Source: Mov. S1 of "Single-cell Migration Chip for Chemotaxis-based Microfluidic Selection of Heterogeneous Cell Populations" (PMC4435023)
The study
The authors build a PDMS-on-glass microfluidic chip in which cultured cells are loaded beside narrow migration channels, so that the movement of individual cells can be followed and cells recovered afterwards.

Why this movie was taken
It films the cell loading step, before any migration assay. Suspended cells are carried in by gravity-driven flow. The view shows part of the loading side: a long, folded serpentine path (40 µm high) and, at the right, short funnel-shaped central paths with a small opening (about 10 µm wide, 20 µm high) beside the entrances of migration channels (10 µm high) that lead off to the right. The image is greyscale transmitted light with no visible fluorescent marker; bright lines are channel walls. The cell line is not stated for this movie; the paper loads several, including SKOV3 ovarian cancer cells (mean diameter about 14 µm). No clock, scale bar or frame interval is given.

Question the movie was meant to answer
What routes do the cells take through the channels during loading, and where do they end up?

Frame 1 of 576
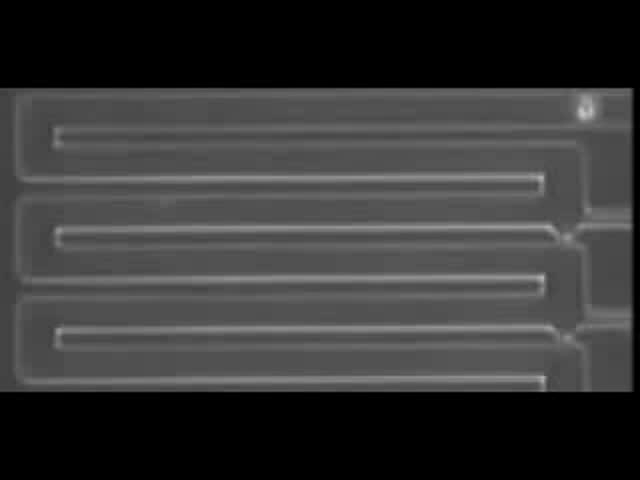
The system is a set of single-cell traps through which living cells are about to be carried in suspension. Suspended cells round up under cortical tension and, without a substrate to grip, drift passively with laminar, gravity-driven flow. At each junction a cell can follow the long serpentine or the short central path, whose funnel narrows to about 10 µm. The short path should offer less resistance and so draw cells in. If they resemble SKOV3 cells, at about 14 µm across, the stiffness of cortex and nucleus should hold them at the opening unless pressure squeezes them through. A lodged cell would raise that path's resistance and divert later cells around the serpentine to the next trap, leaving one cell beside each migration channel. Active crawling into those low channels would come later, after attachment; this movie tests only the passive delivery.

At the start, the traps appear unoccupied. Both visible funnels show the same small bright spot at the opening, so it is probably the constriction's edges, though a single frame cannot exclude trapped material. One bright, rounded body lies in the uppermost channel, upstream if flow runs down the series; it is probably a cell or a small clump, and whether it moves will test that.

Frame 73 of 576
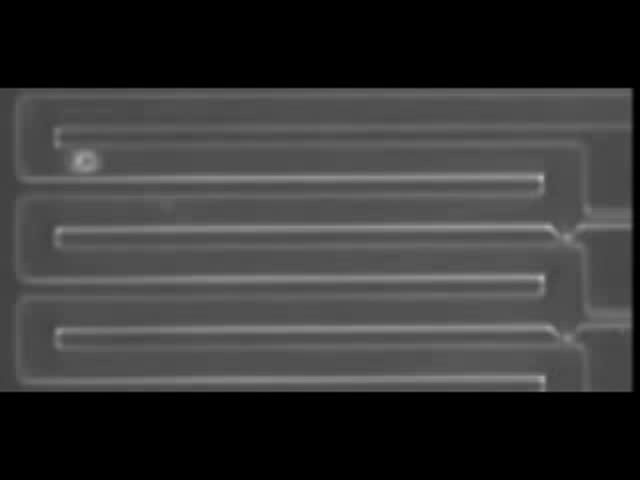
The flow is carrying a suspended cell along the serpentine toward the first trap. The body seen upstream earlier moves along the whole top channel, rounds the far bend and starts back toward the funnels, which confirms that flow runs down the series. It covers nearly equal distances in equal times on the straight run, with no pause, spreading or protrusions. That is how a rounded, unattached cell behaves when fluid drag moves it; a crawling cell would have to grip the substrate and would probably change shape. It keeps near mid-channel on the straight run, where laminar flow is fast, and cuts the corners of the bend slightly to the inside, as expected if it stays on one streamline.

The body now looks like one compact, ring-shaped cell, making a clump less likely, although blur could hide a doublet. Its changing appearance may reflect tumbling or a shift in focus. Both funnels look the same as before and no cell has reached them, so the choice between short path and serpentine is still untested.

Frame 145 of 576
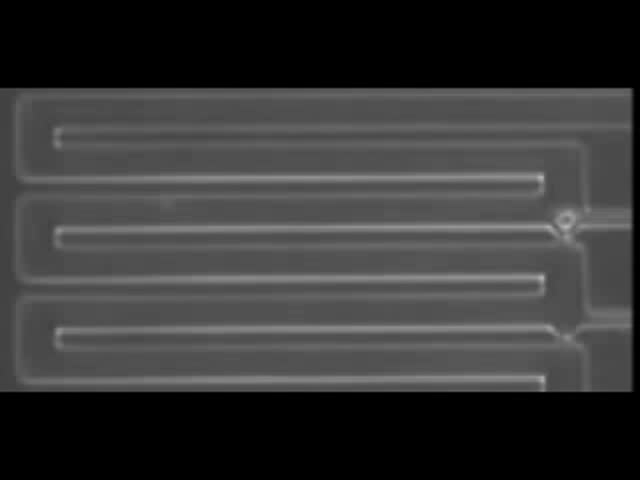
The first cell takes the short central path and stops in the first funnel. It rides the straight run at a broadly steady pace, with one shorter step, rounds the corner and reaches the funnel mouth instead of following the serpentine's next bend. Over the last stretch it barely moves, settling only slightly deeper. This fits the open short path carrying most of the local flow, with drag pressing the cell against the opening while its cortex and nucleus probably resist squeezing through. The cell stays round, with no visible tongue extending past the opening, so any deformation is small. Its sharper ring is probably less motion blur or better focus, not a change in the cell.

The bright spot at the opening persists below the cell and in the empty second funnel, supporting the reading that it is the constriction. The cell now sits beside the migration channel entrance without entering it. Whether it is firmly held, and diverts later cells, remains to be seen.

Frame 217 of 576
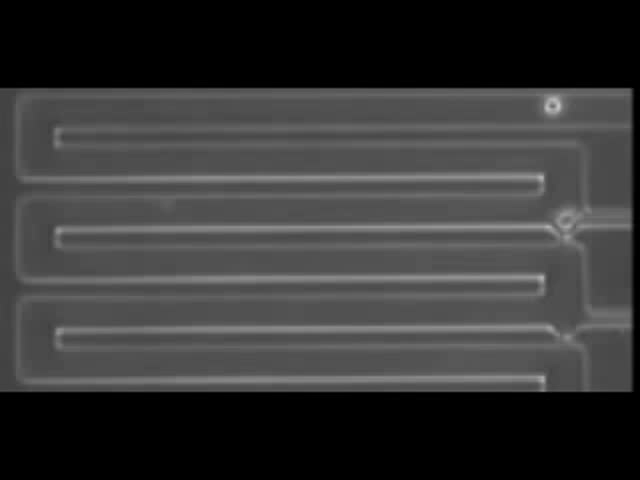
The first cell stays lodged in the funnel, so the earlier stop was a real capture rather than a brief pause. It holds one position for as many frames as it earlier needed to travel the top channel and round the bend. A second rounded cell comes into the upstream channel only at the end of the interval, which shows that suspension is still being delivered and argues against the first cell having stopped because flow ceased.

Drag from fluid leaking past the trapped cell probably presses it against the opening, while its cortex and nucleus resist further squeezing. It shows no passage through the opening or extension into the migration channel. Its outline does become slightly lopsided, with a faint edge gradually appearing on the side facing the migration channel mouth and then staying. That could be a small bulge, a slight rotation or the start of adhesion, but it is faint enough that focus or compression could also produce it.

The newcomer will be the first test of diversion: if the trapped cell raises the short path's resistance enough, this one should follow the serpentine to the second funnel, which is still empty.

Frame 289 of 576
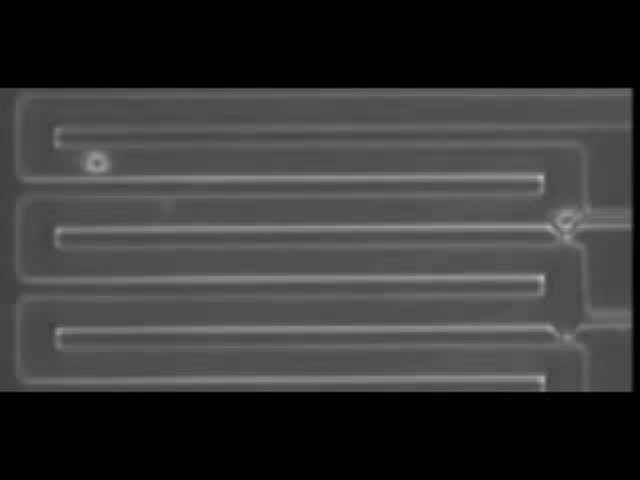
The flow is carrying the second cell toward the occupied trap at almost the same pace as the first. In about as many frames as its predecessor needed, it travels the upstream channel, rounds the far bend and starts back. Its steps are nearly equal on the straight run and shorten only modestly in the bend, where cutting the corner accounts for part of the difference, so it is a passively carried, rounded cell. Doubled outlines partway along are blended video frames, because a single ring appears before and after, so this is not a pair or a division.

That nearly unchanged pace, within a few percent, suggests that plugging one short path barely lowers the total flow. Probably fluid now takes the serpentine around the trapped cell, and one detour adds little resistance to the whole series. The trapped cell keeps its place, with no visible squeezing through or extension into the migration channel. The second cell has not yet reached the junction, so diversion remains a prediction, and the second funnel is still empty.

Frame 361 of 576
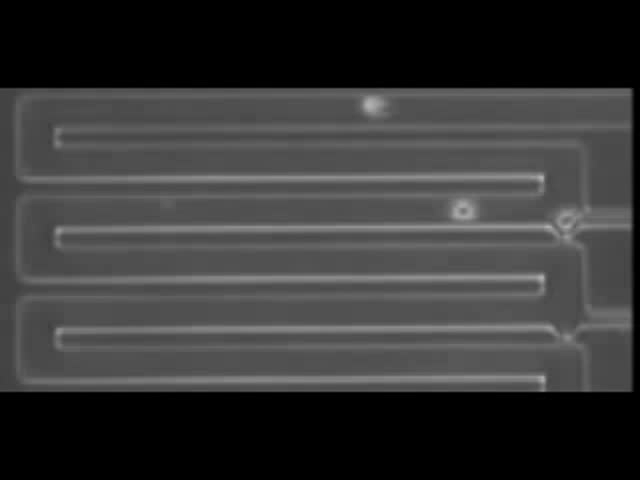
The second cell bypasses the occupied trap, so the diversion predicted earlier now happens. It crosses the straight run at its earlier pace, rounds the corner, veers to the detour side until its outline overlaps the trapped cell's, and heads back along the serpentine. The overlap means contact or near-contact, or passage at another height, yet it neither lodges nor sticks. Where the first cell was drawn into the funnel, this one follows the detour. The lodged cell has probably raised the short path's resistance enough to send most fluid around it; other serpentine traps are designed so that cells enter empty sites and bypass occupied ones [PMC4661846].

Past the junction, the second cell covers only about two-thirds of its previous distance per interval. Some flow may therefore still leak around the trapped cell, which would keep it pressed in place, although slowing from the bend or a slower streamline could also explain this brief change. The trapped cell stays seated.

A third body enters upstream at about the same pace the others had, so total delivery seems undiminished. It looks brighter and less ring-like; whether it is a defocused cell or a small clump is unclear. The second funnel remains empty.

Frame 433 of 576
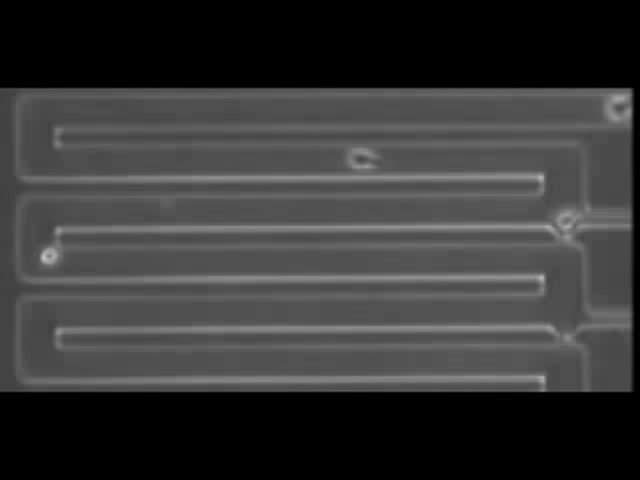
The trapped cell keeps its seat, and the detour carries the second cell past it for good: this cell travels the whole return run, rounds the far bend and is now turning toward the second, still empty funnel. It stays compact and round, so fluid drag still accounts for its movement.

Its slower pace lasts along the straight run, weakening the earlier idea of a brief slowing from the bend. Over the same frames, the third body upstream covers more ground at almost every step. Because all the fluid passes upstream, the difference suggests that some flow still leaks past the trapped cell and presses it in place, although different cell sizes or streamlines could contribute. Both moving cells take one shorter step together, pointing to a shared flow fluctuation or uneven video timing rather than cell behaviour.

The third body now resolves into a single ring-shaped cell, making a clump unlikely; its brief doubling is frame blending. It approaches the occupied trap while a fourth cell enters upstream, so it can repeat the diversion test.

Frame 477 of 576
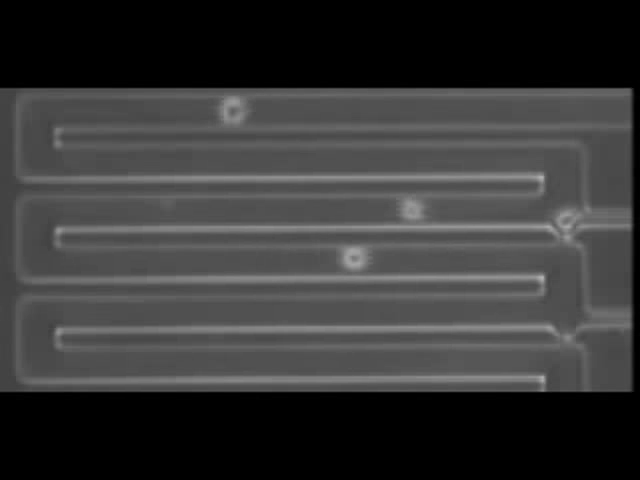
The occupied trap diverts a second newcomer, so bypass is now repeatable. The third cell runs up to the junction, comes into contact or near-contact with the trapped cell, and within a few frames is heading back along the serpentine. Its outline blurs into its neighbour's during the pass, but the two separate and the trapped cell keeps its seat, so neither adhesion nor the jostling was enough to change the outcome.

The third cell also offers a cleaner test of leakage, because the same cell covers only a little over half its former distance per frame after the junction, close to the second cell's pace. Cell size alone cannot explain that. Some fluid probably still escapes past the trapped cell or into the migration channel, although a shift to a slower streamline remains possible. The fourth cell, also upstream, moves more slowly than the third did there, so streamline or size does matter.

The second cell is past halfway on its run toward the still empty second funnel.

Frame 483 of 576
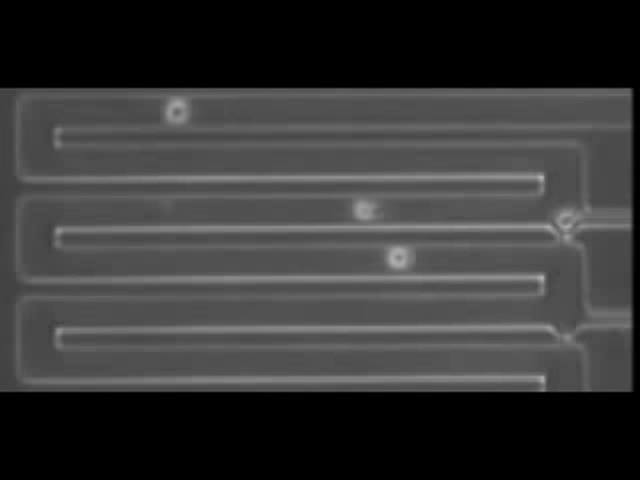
The flow carries all three free cells onward in lockstep. The second and third cells run in opposite directions along the detour at nearly the same pace, although the third looks fainter and less sharply ringed. That match suggests the detour's flow sets their speed, with no sign that brushing the trapped cell left the third one sticky or slowed.

Over the same frames, the fourth cell upstream covers only about a fifth to a quarter more ground than either of them. The third cell's near-halving at the junction therefore probably overstated the leak: part of it likely came from leaving a fast streamline. A modest leak past the trapped cell still fits.

All three cells pause and advance together, which is repeated video frames rather than pulsing flow; this favours the timing explanation for the earlier shared short step. The trapped cell stays round and seated. The second cell has not yet reached the empty second funnel, so the next capture is still untested.

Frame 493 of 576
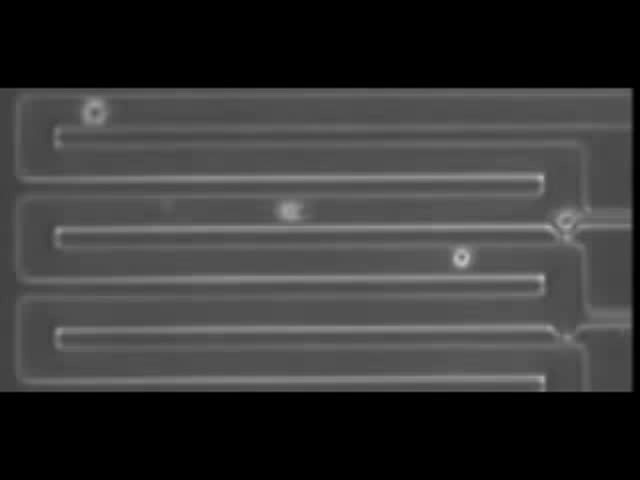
The flow keeps delivering the second cell toward the empty second trap at a steady pace, with no acceleration yet as it nears the junction. Its ring tightens and sharpens as it travels. A cell would hardly shrink that quickly, so it has more likely changed height and come into better focus, perhaps by slowly sinking in the 40 µm deep channel.

The third cell, still blurred and so probably at another depth, now covers roughly 15% more ground than the second in the same detour. The near match in their speeds reported earlier does not hold. Because laminar flow is slower near the walls, depth and streamline could explain this gap. The fourth cell outpaces the third by only about a tenth, so upstream-versus-detour speed is now weak evidence for a leak past the trapped cell.

The trapped cell stays round and seated, and the second funnel remains empty.

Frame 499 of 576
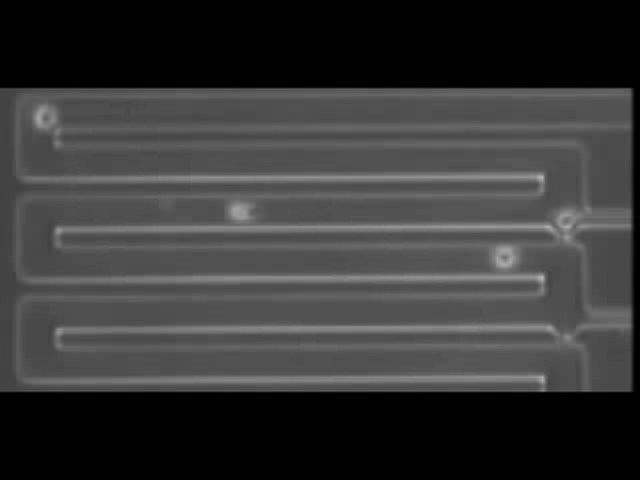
The flow brings the second cell almost to the corner above the second trap, still at an even pace, so the empty funnel has not yet visibly drawn it in. Its ring has broadened and softened again, and this reversal weakens the earlier suggestion that it was slowly sinking. A cell suspended in shear flow tumbles, so an off-centre nucleus or slightly uneven shape could change how it refracts light; small height changes or video compression are alternatives. True swelling is unlikely over so few frames, and the unchanged speed gives no sign of attachment.

The third cell again covers nearly a fifth more ground than the second within the same detour, so that difference is lasting and probably reflects streamline or depth. The fourth cell reaches the far bend and begins to turn close to the inner wall, as the first did. The trapped cell stays round and seated.

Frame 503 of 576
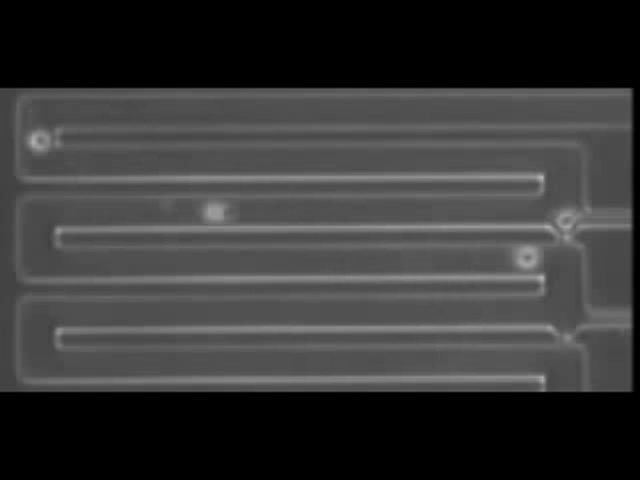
The flow carries the second cell to the start of the corner leading to the second trap, while the fourth cell rounds the far bend upstream slightly on the inside, as the first did. Both stay round with no sign of gripping a wall, so drag on suspended cells still explains their movement. All free cells advance in a single step after repeated frames, so the intervening stillness is not a biological pause.

The second cell covers about the same ground per real step as before, while the third remains slightly faster. The second cell is now close to where the first funnel's opening rejoins the serpentine. If fluid leaks past the trapped cell through that opening, it should rejoin here; fluid lost into the migration channel would not. The fair comparison is the matching passage above the first trap, which is broader than the serpentine lanes: each of the three cells that crossed it slowed to roughly three-quarters of its straight-run pace. Without a leak the second cell should slow as much again beyond this corner; with one it should slow less. That is a better test than comparing different cells.

The trapped cell stays seated, and the second funnel remains empty.

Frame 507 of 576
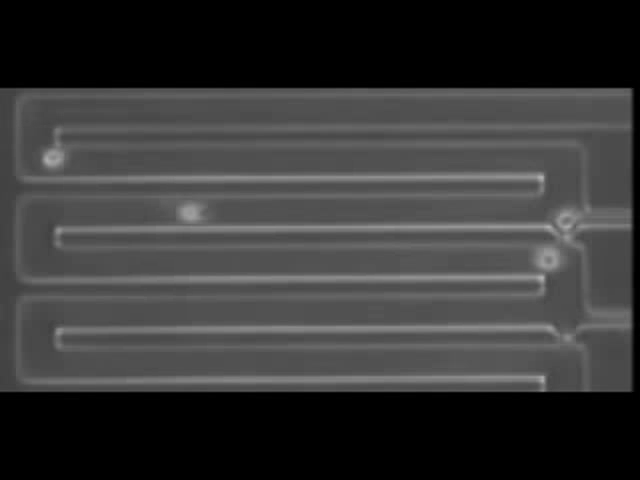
The flow turns the second cell into the corner just beneath the first funnel's outlet, where any fluid leaking past the trapped cell would rejoin the serpentine. In the interval's single real advance, it covers about its usual distance and shifts only marginally away from the outlet. A leak therefore gives it no visible push yet, but the cell has only just reached the confluence and lies toward the inner wall, so the test really begins beyond this corner.

Upstream, the fourth cell completes its turn close to the inner wall and starts toward the occupied trap. It stays round and keeps moving around the bend, as an unattached cell held near one laminar streamline should. The third cell again travels slightly farther than the second, so their speed difference persists. The second cell's ring softens once more, probably through tumbling or focus. The trapped cell remains seated, and the second funnel is empty.

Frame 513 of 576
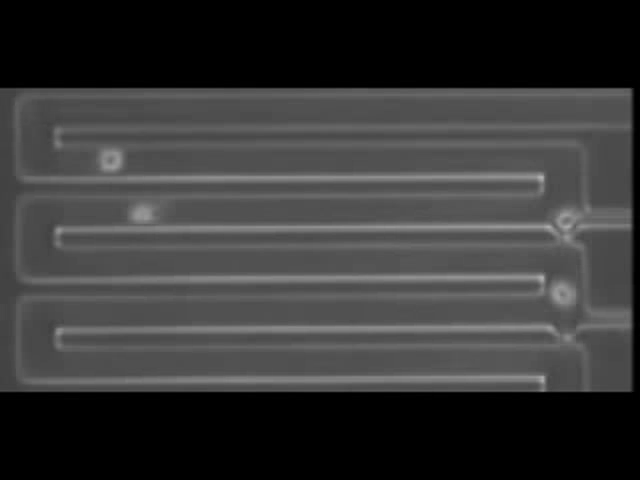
The flow carries the second cell past the first funnel's outlet and down the middle of the short passage toward the second trap. It now lies almost in line with the empty opening, about one and a half of its recent steps away, still round and moving freely. In both real advances it covers only about a tenth less ground than on the straight run, although this passage is broader than the lane it came from. In the matching passage above the first trap the same cell lost about a quarter of its pace, and the first cell did much the same when that trap was empty. The smaller loss here brings the second cell back to about nine-tenths of its speed above the first trap, against about seven-tenths in the detour. That fits leaked fluid rejoining at the outlet, although this is one cell and a change of streamline or height in the corner could contribute.

The fourth cell drifts from the inner corner toward mid-channel after its bend and now outpaces the third by about a fifth, more than the recent tenth. Faster laminar flow near the channel centre could explain part of that, as could the leak. The first cell keeps its seat, and the second funnel remains empty, so capture there is still untested.

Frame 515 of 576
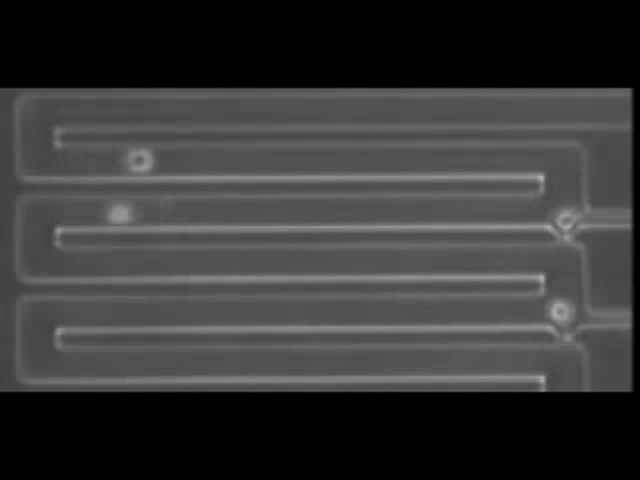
The flow delivers the second cell to the mouth of the empty second funnel in a single real advance, leaving it roughly half a step short of the position the first cell holds in its own trap. The step is slightly shorter than the last two, so fluid drag on a round, unattached body still explains its approach, with no sudden pull toward the opening. That is reasonable, because strong acceleration is expected only where the funnel narrows. It lies slightly to the serpentine side of the opening, so both routes may still compete for it; the shift is too small to show which is winning. Its ring looks more compact and sharper again, probably from tumbling or focus.

The fourth cell, now near mid-channel, outpaces the third by about a quarter. A faster central streamline could account for this, though a leak past the first trapped cell also fits. The first cell stays seated. Capture in the second funnel looks imminent but has not yet occurred.

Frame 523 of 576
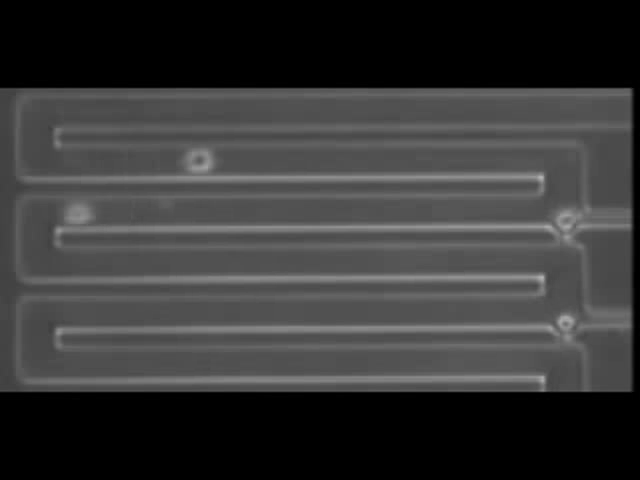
The second cell is captured in the second funnel, so filling the traps in sequence has now worked twice. It takes the short path instead of the serpentine, moving inward and into line with the opening in one real advance. It then holds that position through the next, while both free cells keep moving. As in the first trap, fluid draining through the open short path probably pulled the cell in, and drag now presses it against the constriction. It stays round, with nothing visible beyond the opening. Its ring looks smaller and sharper than the first cell's, and its centre sits marginally deeper. The ring narrowed by about a quarter during capture, however, and in flight this cell looked nearly as wide as the first, so a change of height or focus on seating is likelier than a much smaller cell.

The fourth cell keeps its pace after this capture, so plugging a second short path barely lowers total flow. It now outpaces the third by about 40%, partly because the third is slowing as it nears the far bend. A leak could contribute, but the third cell also runs slightly nearer the inner wall, where laminar flow is slower. The third cell will be the first to test diversion at the second trap.

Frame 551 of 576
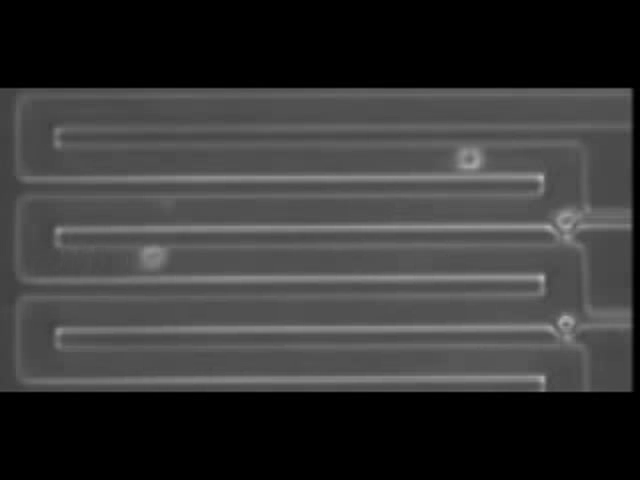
The second capture now looks stable: the second cell keeps its position and round shape throughout the interval while both free cells keep moving, so it is held rather than pausing. The first cell also stays seated. Neither shows visible passage through its opening or entry into a migration channel.

The third cell rounds the far bend close to the inner wall, slows slightly there, then regains its pace along the run toward the second trap. The fourth, staying round and near mid-channel, moves evenly toward the first trap at about one and a half times the third's straight-run speed. Their positions across the laminar profile probably explain much of this gap, though a leak past the first trapped cell could still add to it.

I expected the third cell to test diversion at the second trap, but at this pace it will probably not get there before the movie ends. The fourth should reach the first trap within a few advances, giving diversion there a third trial.

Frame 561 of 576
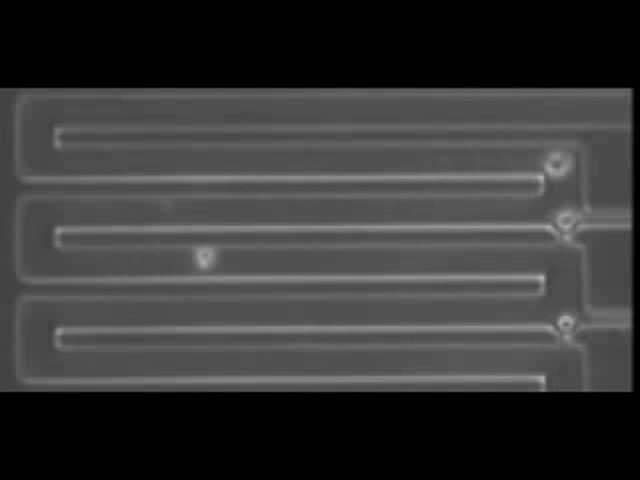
The flow brings the fourth cell to the corner above the first trap, so the third trial of diversion there is about to begin. It makes three real advances of nearly equal length, and in the last it starts to turn close around the end of the dividing wall. It is still round and unattached, and about two more such steps would bring it to the trapped cell.

The third cell also advances evenly toward the second trap, but the fourth now covers about 1.7 times its distance. I attributed much of that gap to their positions across the channel, but the third lies only slightly nearer the inner wall, which looks too little by itself. A difference in height within the 40 µm channel, which this view cannot measure, could add to it, as could a leak past the first trapped cell. The third cell's ring tightens and brightens without a change in pace, so focus or tumbling is more likely than shrinkage.

Both captured cells stay seated and round.

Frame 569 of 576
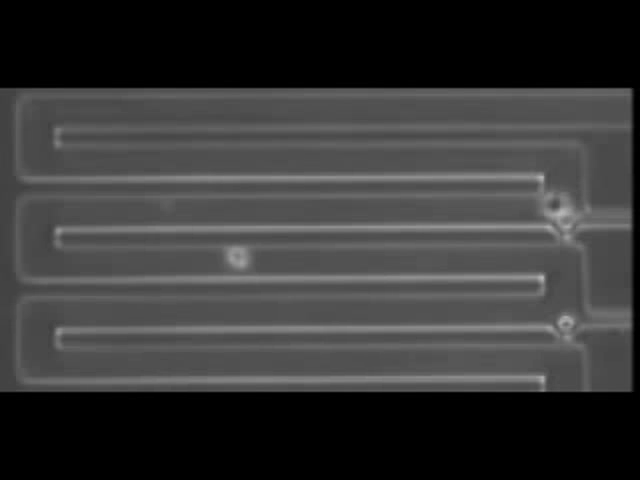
The fourth cell is swinging toward the serpentine detour as it meets the trapped cell, so the third trial of diversion is tipping toward bypass but is not yet finished. In one real advance it comes down past the end of the dividing wall, and in the next it veers to the detour side of the funnel. The occupied short path therefore still seems to offer more resistance than the detour.

The two cells' outlines now overlap, which means contact or near-contact, or one cell riding higher in the 40 µm deep channel. The trapped cell does not shift, so drag, perhaps helped by adhesion, still holds it.

The fourth cell's steps shorten through the corner while the third keeps its usual step, cutting its lead from about 1.7 to 1.2 times. Total flow has therefore probably not fallen. The passage before the trap is broader than the lanes, and the first cell slowed about as much here when the trap was empty, so most of this slowing needs no leak; veering and brushing the neighbour could add to it. Only the fourth cell's speed along the detour can show whether a leak contributes. The second captured cell stays seated and round.

